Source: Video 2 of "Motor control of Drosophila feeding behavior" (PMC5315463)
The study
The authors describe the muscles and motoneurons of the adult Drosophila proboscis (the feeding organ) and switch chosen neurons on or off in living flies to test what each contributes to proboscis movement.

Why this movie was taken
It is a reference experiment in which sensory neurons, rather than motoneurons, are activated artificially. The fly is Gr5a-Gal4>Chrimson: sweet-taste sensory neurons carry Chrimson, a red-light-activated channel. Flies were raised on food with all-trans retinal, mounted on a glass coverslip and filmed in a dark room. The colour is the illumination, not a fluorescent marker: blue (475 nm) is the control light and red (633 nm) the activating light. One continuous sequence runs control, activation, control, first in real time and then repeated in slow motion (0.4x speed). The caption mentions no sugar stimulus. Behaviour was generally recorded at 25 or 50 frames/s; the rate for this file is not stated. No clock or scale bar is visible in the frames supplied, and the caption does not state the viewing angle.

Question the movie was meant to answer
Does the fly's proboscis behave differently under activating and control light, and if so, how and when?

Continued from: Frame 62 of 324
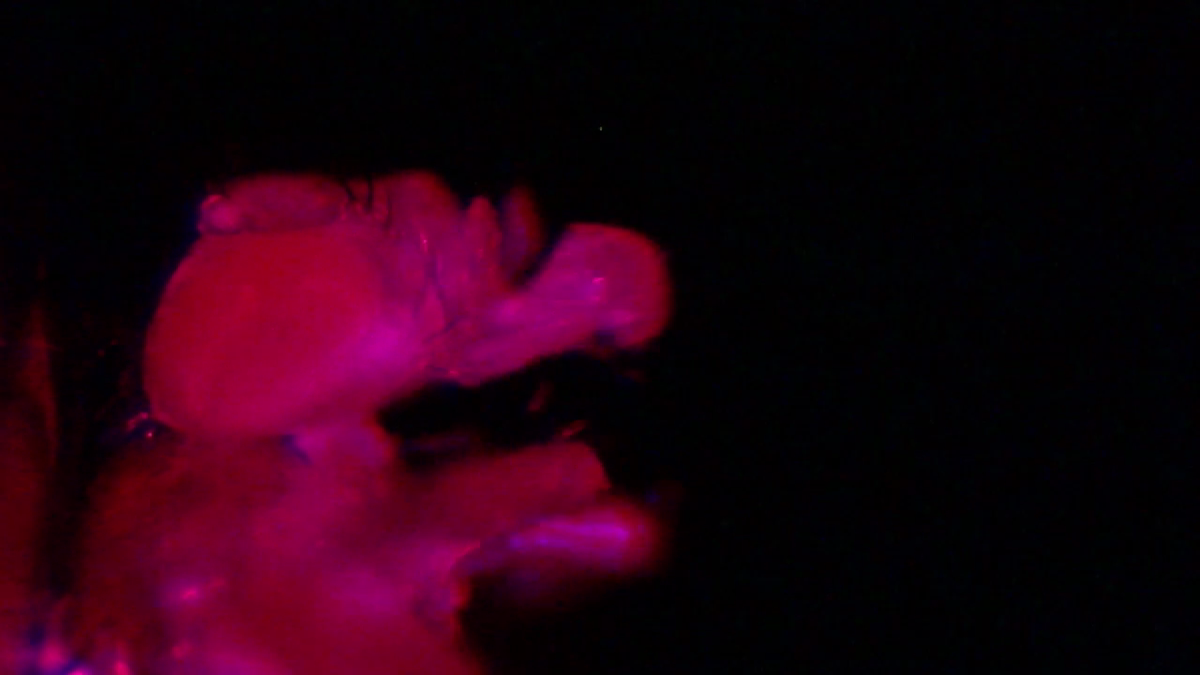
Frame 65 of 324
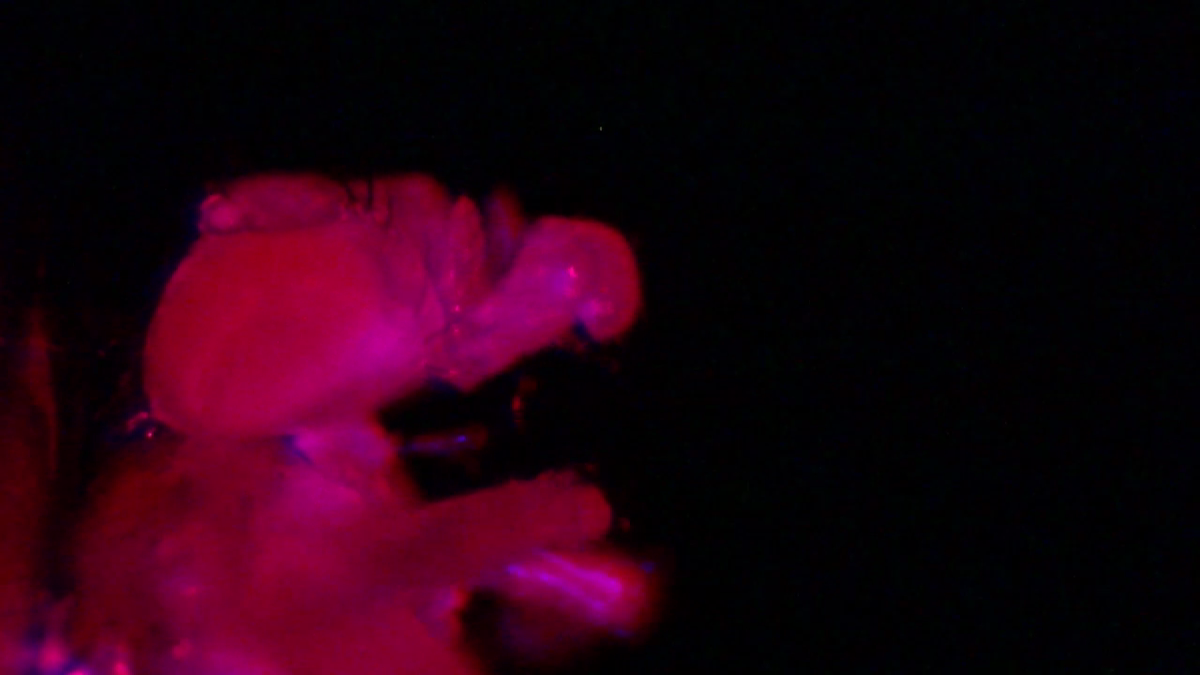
The feeding muscles are bringing retraction to a halt partway, leaving the proboscis protruding rather than folding it back against the head. The rostrum still draws the palps faceward over the first two frame steps, but each step is smaller than the last, and the final one brings almost no change. Protractor and retractor forces may be nearly balanced here, perhaps because sweet drive persists under the activating light. It could equally be a turning point before another extension; one nearly still step cannot separate these.

The labella bend further toward the legs, deepening the cleft with the haustellum, but their end stays about as broad as before. This probably reflects relaxing labellar extensors more than closing of the lobes, although a side view cannot prove either.

Both forelegs' femora lower together, away from the head, so the legs are not always out of step. The proboscis settles while they are still moving, which again suggests separate control.

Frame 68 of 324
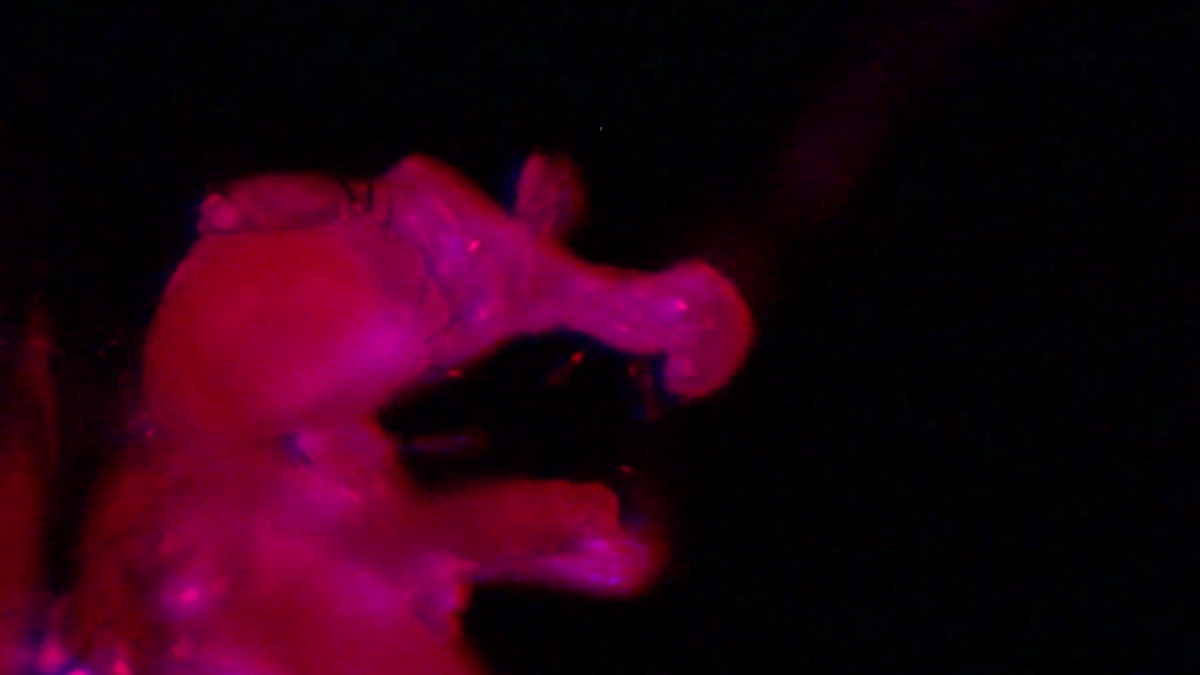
The sweet-driven circuit is launching a second extension under unbroken activating light, so the near-standstill at the last note was a turning point rather than a held posture. The rostrum starts out slowly, then protracts faster, carrying the palps away from the face. The haustellum unfolds with it and over the last step swings through an arc toward the legs, almost into line with the rostrum. Protractors and haustellum extensors have probably been recruited again, before the proboscis had fully folded.

The labella stay hooked toward the legs, separated from the haustellum by a cleft, but they are already about as broad as at the peak of the first stroke. At the same stage of that stroke they were a compact knob about a fifth narrower. The second stroke therefore seems to start with the labella still partly opened or extended, rather than repeating the full distal sequence.

Steadily fading sensory drive now looks a poorer explanation for the retraction. A central rhythm or proprioceptive feedback acting on continued sweet input fits better, though one repeat cannot establish a rhythm. The eye stays fixed, and a blurred limb, probably a distal foreleg, appears beyond the tip only after extension is under way, so neither head nor leg explains the stroke.

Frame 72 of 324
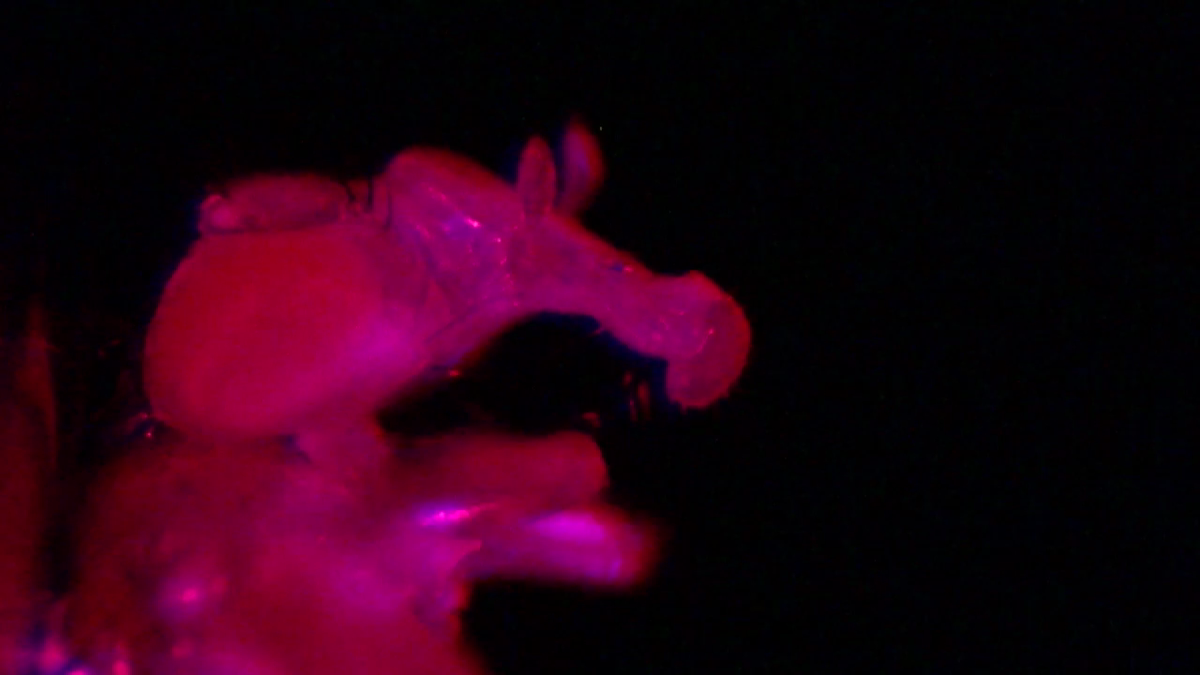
The second extension ends in a brief hold rather than an immediate reversal. The labellar tip makes no further outward progress; the haustellum tilts slightly more toward the legs over the first two frame steps, then rostrum and haustellum stay almost still. Protractors and retractors are probably balanced near the end of this stroke, with sweet drive continuing under the activating light.

The labella keep a large, rounded end with bristles now sharp along its edge. Early in the hold they are about as broad as at the first stroke's peak, and they then tilt further toward the legs instead of lifting on the face side. The two strokes therefore differ in labellar tilt more than in labellar breadth, perhaps because the labellar muscles are recruited in a different balance or because the haustellum is held at a different angle. A side view cannot show how far the lobes are parted.

The two maxillary palps separate as the haustellum settles, suggesting a slight twist of the rostrum or movement of the palps themselves. The foreleg femora first lower, then rise together beside the nearly motionless proboscis, again indicating separate control.

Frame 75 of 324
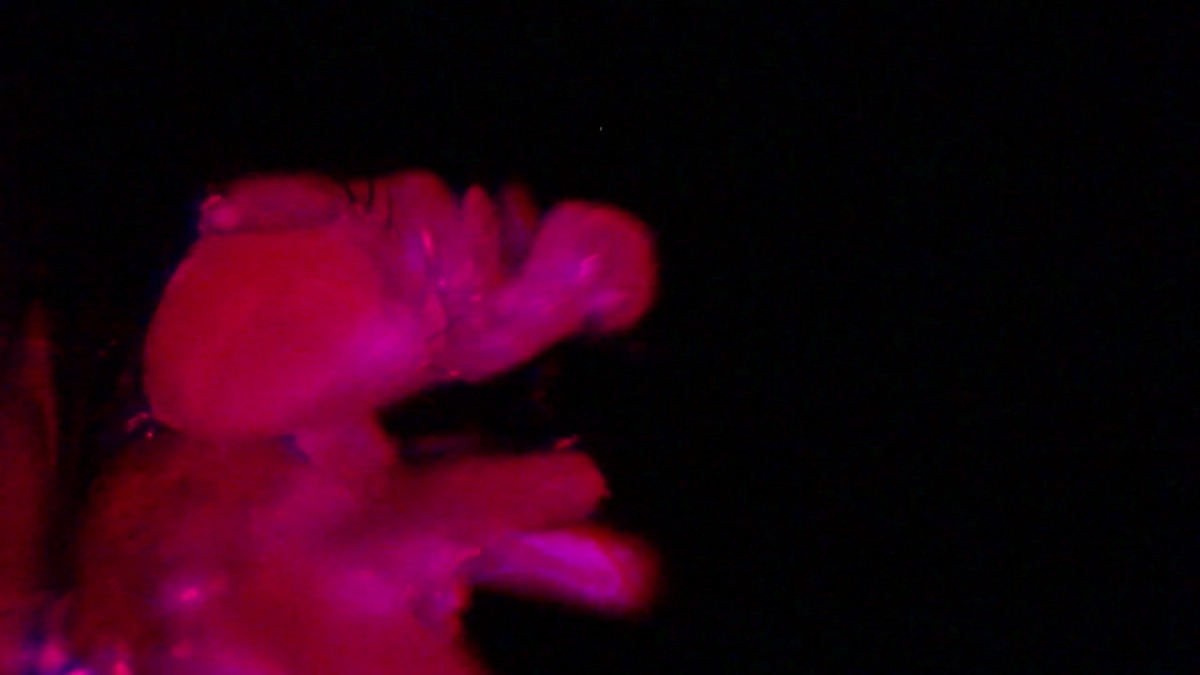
The feeding circuit ends the brief hold and withdraws the proboscis a second time, again under unbroken activating light. Extension and retraction are therefore repeating, which strengthens the case for a central rhythm or movement feedback acting on continued sweet drive. The rostrum leads: the palps move faceward while the labellar tip has scarcely shifted. Only then does the haustellum swing toward the face, closing the gap with the palps, and the tip draws back. Rostrum retractors probably act first and haustellum flexors just after, as in the first withdrawal.

The labella are carried back still broad, as in the first withdrawal, and become less hooked toward the legs. The brief faceward lift seen at the first peak did not precede this withdrawal, so that lift seems unnecessary for triggering retraction.

The eye stays fixed, and one foreleg femur lowers while the other changes little.

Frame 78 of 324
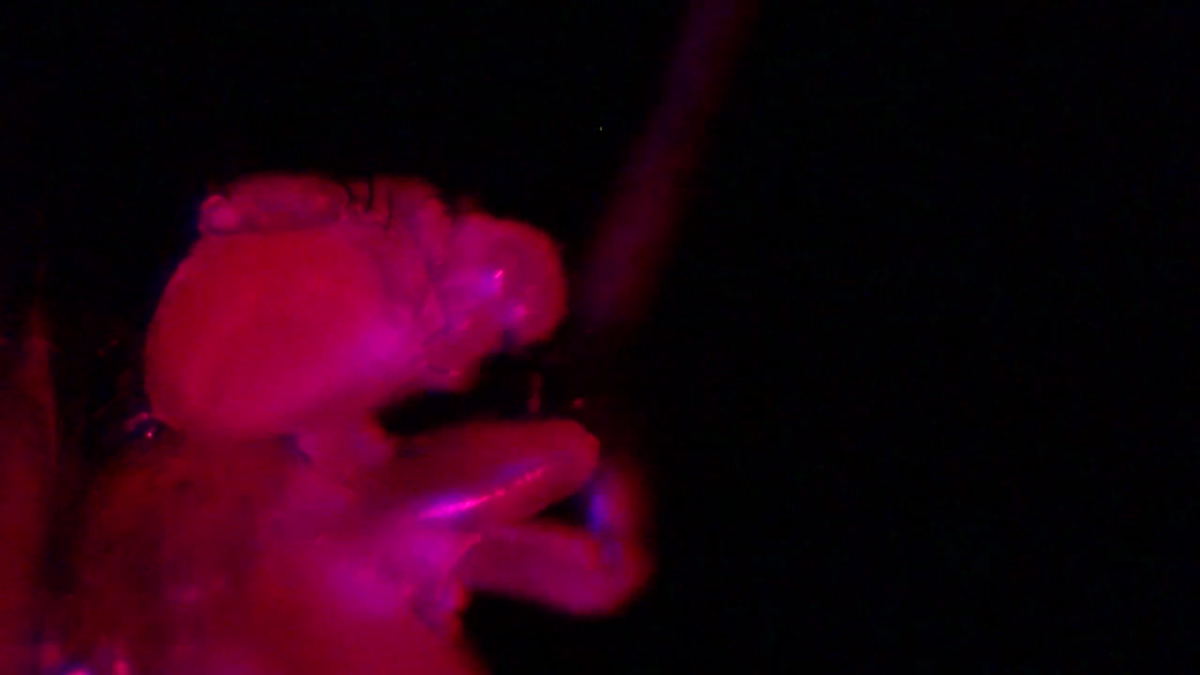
The feeding muscles carry the second withdrawal into a compact fold, still under activating light. The haustellum closes against the rostrum and the palps are drawn in with it, until the stalk and its faceward gap have almost disappeared. Tip retreat is fastest over the middle frame step and slower over the last, so the stroke is probably nearing its end. Haustellum flexors and rostrum retractors now seem to act together, after the rostrum's earlier lead.

The labella remain a rounded knob beyond the fold, with a cleft on the leg side, so the proboscis is not fully tucked away. Whether this is another turning point or true rest depends on what follows.

One foreleg's tibia swings up and then toward the face, reaching close to the labella. Retraction was already under way and a gap remains, so a push is unlikely. The other femur rises late, after most of the folding, again suggesting separate control.

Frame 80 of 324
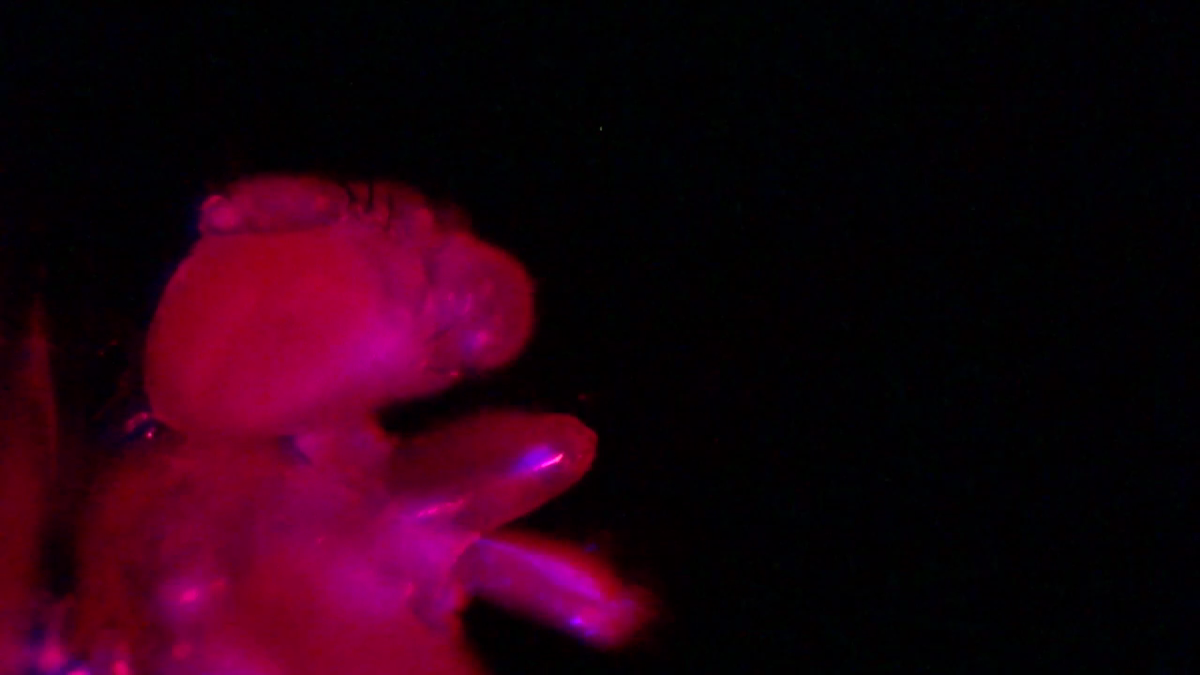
The feeding muscles fold the proboscis further than in the first withdrawal, bringing it close to its compact starting shape while the activating light stays on. Over both frame steps the labellar knob keeps moving back toward the head at a similar pace, so the slowing I noted last time did not mark the end of the stroke. The knob also rolls toward the legs, and the cleft on that side closes over the last step, leaving one rounded bulge beside the eye. Rostrum retractors probably continue to pull while haustellum flexors, and perhaps relaxing labellar extensors, tuck the tip in.

Near-complete folding under unbroken light shows that presumed sweet drive does not enforce a minimum extension. A deeper cycle or a weakening response could both explain it; another extension would favour the former.

One foreleg's femur lowers and its distal part leaves the face early, yet folding continues, further weakening a leg push. The other femur shifts little.

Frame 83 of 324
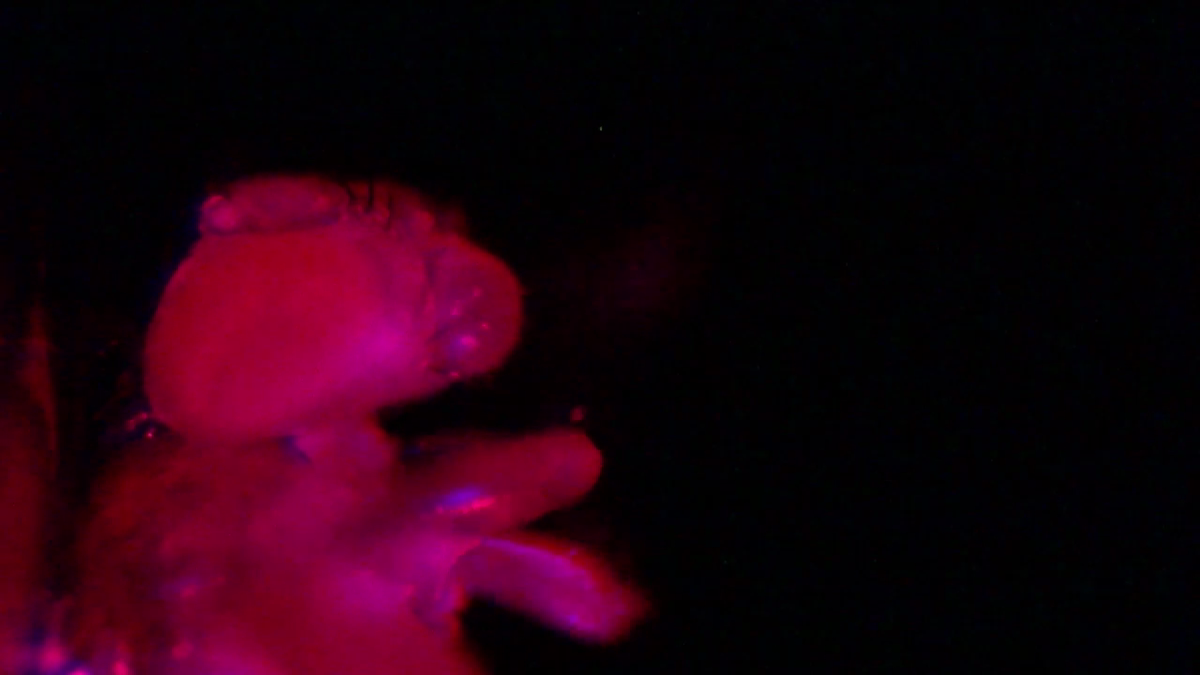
The feeding muscles finish folding the proboscis and leave it nearly parked against the head, even though the activating light stays on. The bulge beside the eye draws in only slightly, in small steps far slower than the preceding withdrawal, and its outline becomes smoother and rounder. Rostrum retractors and haustellum flexors are probably near the end of their travel, with the labella tucked in. Unlike the first withdrawal, which turned around partway, this one goes essentially to the compact starting posture. That could be the low point of a deeper cycle or a pause as the response adapts; no new protraction has begun.

One foreleg meanwhile makes a fast sweep. Its femur rises as the tibia opens outward, showing a bristle-lined distal limb; the knee then bends more sharply, bringing the limb toward the face before it blurs away and the femur lowers. The proboscis does not respond to this sweep, so leg motor output continues while feeding output falls quiet.

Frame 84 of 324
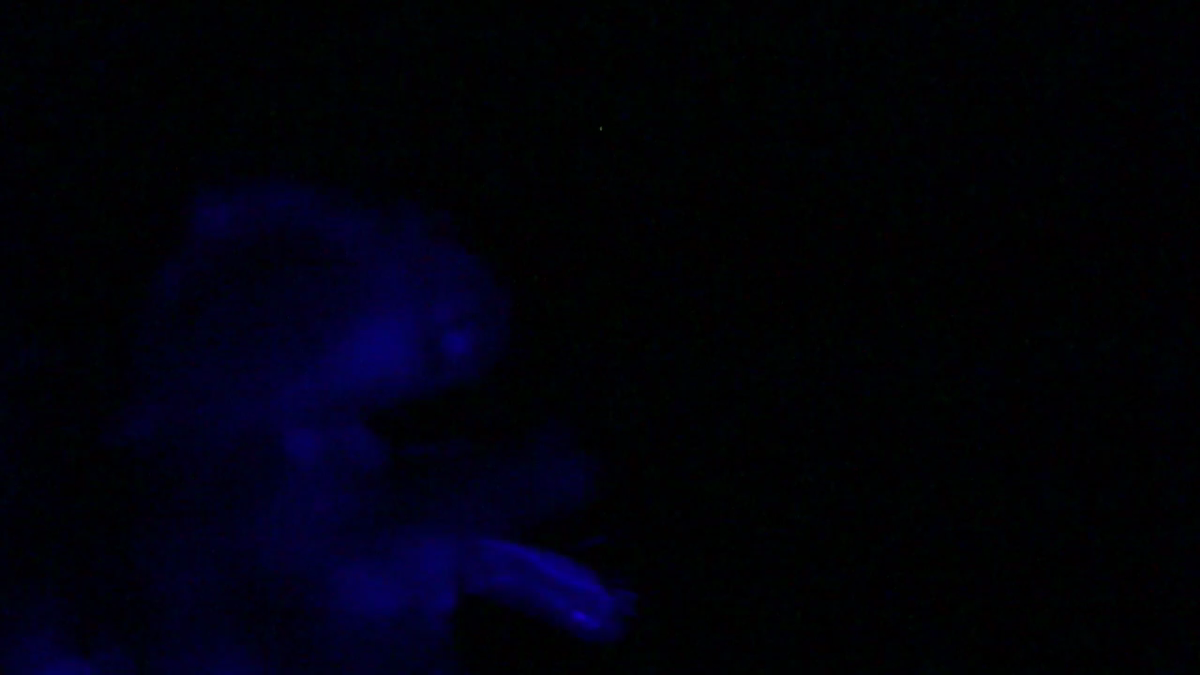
The activating light has just gone off, so Chrimson channels in the Gr5a neurons should be closing and sweet drive falling. The feeding muscles show no visible reaction: the proboscis stays folded as a compact bulge beside the eye, with the bright spot on its surface in almost the same place. The second withdrawal was complete before this switch, so loss of the light cannot have caused it. That strengthens the case for a central rhythm, movement feedback or adaptation ending each extension. The switch also cuts short the test I was waiting for. Two extensions fit within the illuminated period, and the final fold could be either the trough before a third or a response that was fading.

The eye looks dark again, as in the first control period, probably because its screening pigments absorb blue. Both foreleg femora hold nearly the same positions, so this frame is mainly the starting posture for the second control period. Dim light could hide small labellar movements.

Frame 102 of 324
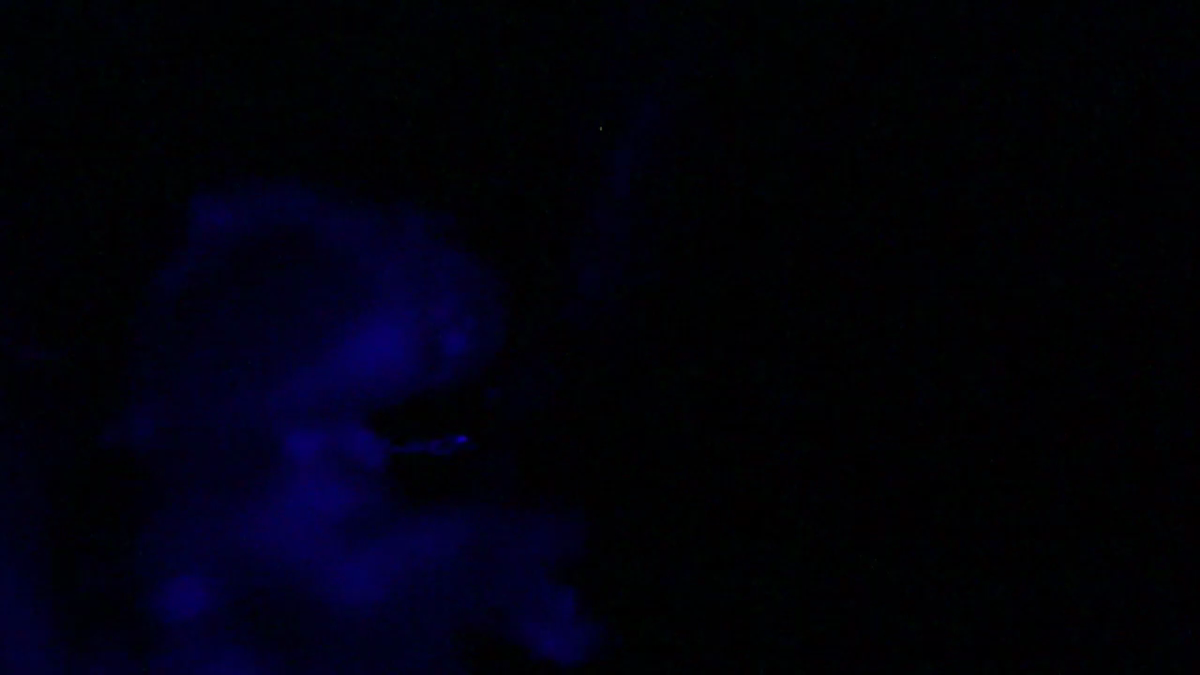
The feeding circuit stays quiet after the sweet drive is removed: the proboscis remains a compact bulge beside the eye, its surface spot essentially fixed, and no third extension appears. Under activating light, the second extension began roughly 14 frames after the first, so this 18-frame interval is long enough to have shown another full stroke. Any central rhythm therefore doesn't visibly outlast the light. It probably needs continuing Gr5a input, although the response could already have adapted before the switch, and small labellar movements could be lost in the dimness.

The forelegs show that the fly is still motor-active. A tibia opens outward, its limb reaching well above the head, then it stands nearly upright before the face, and a limb later reaches outward again. The femora shift as well. Leg movement thus continues in both control periods and under activating light, whereas clear extension has so far occurred only under activating light. This supports a selective effect of sweet-neuron activation on feeding muscles rather than general arousal.

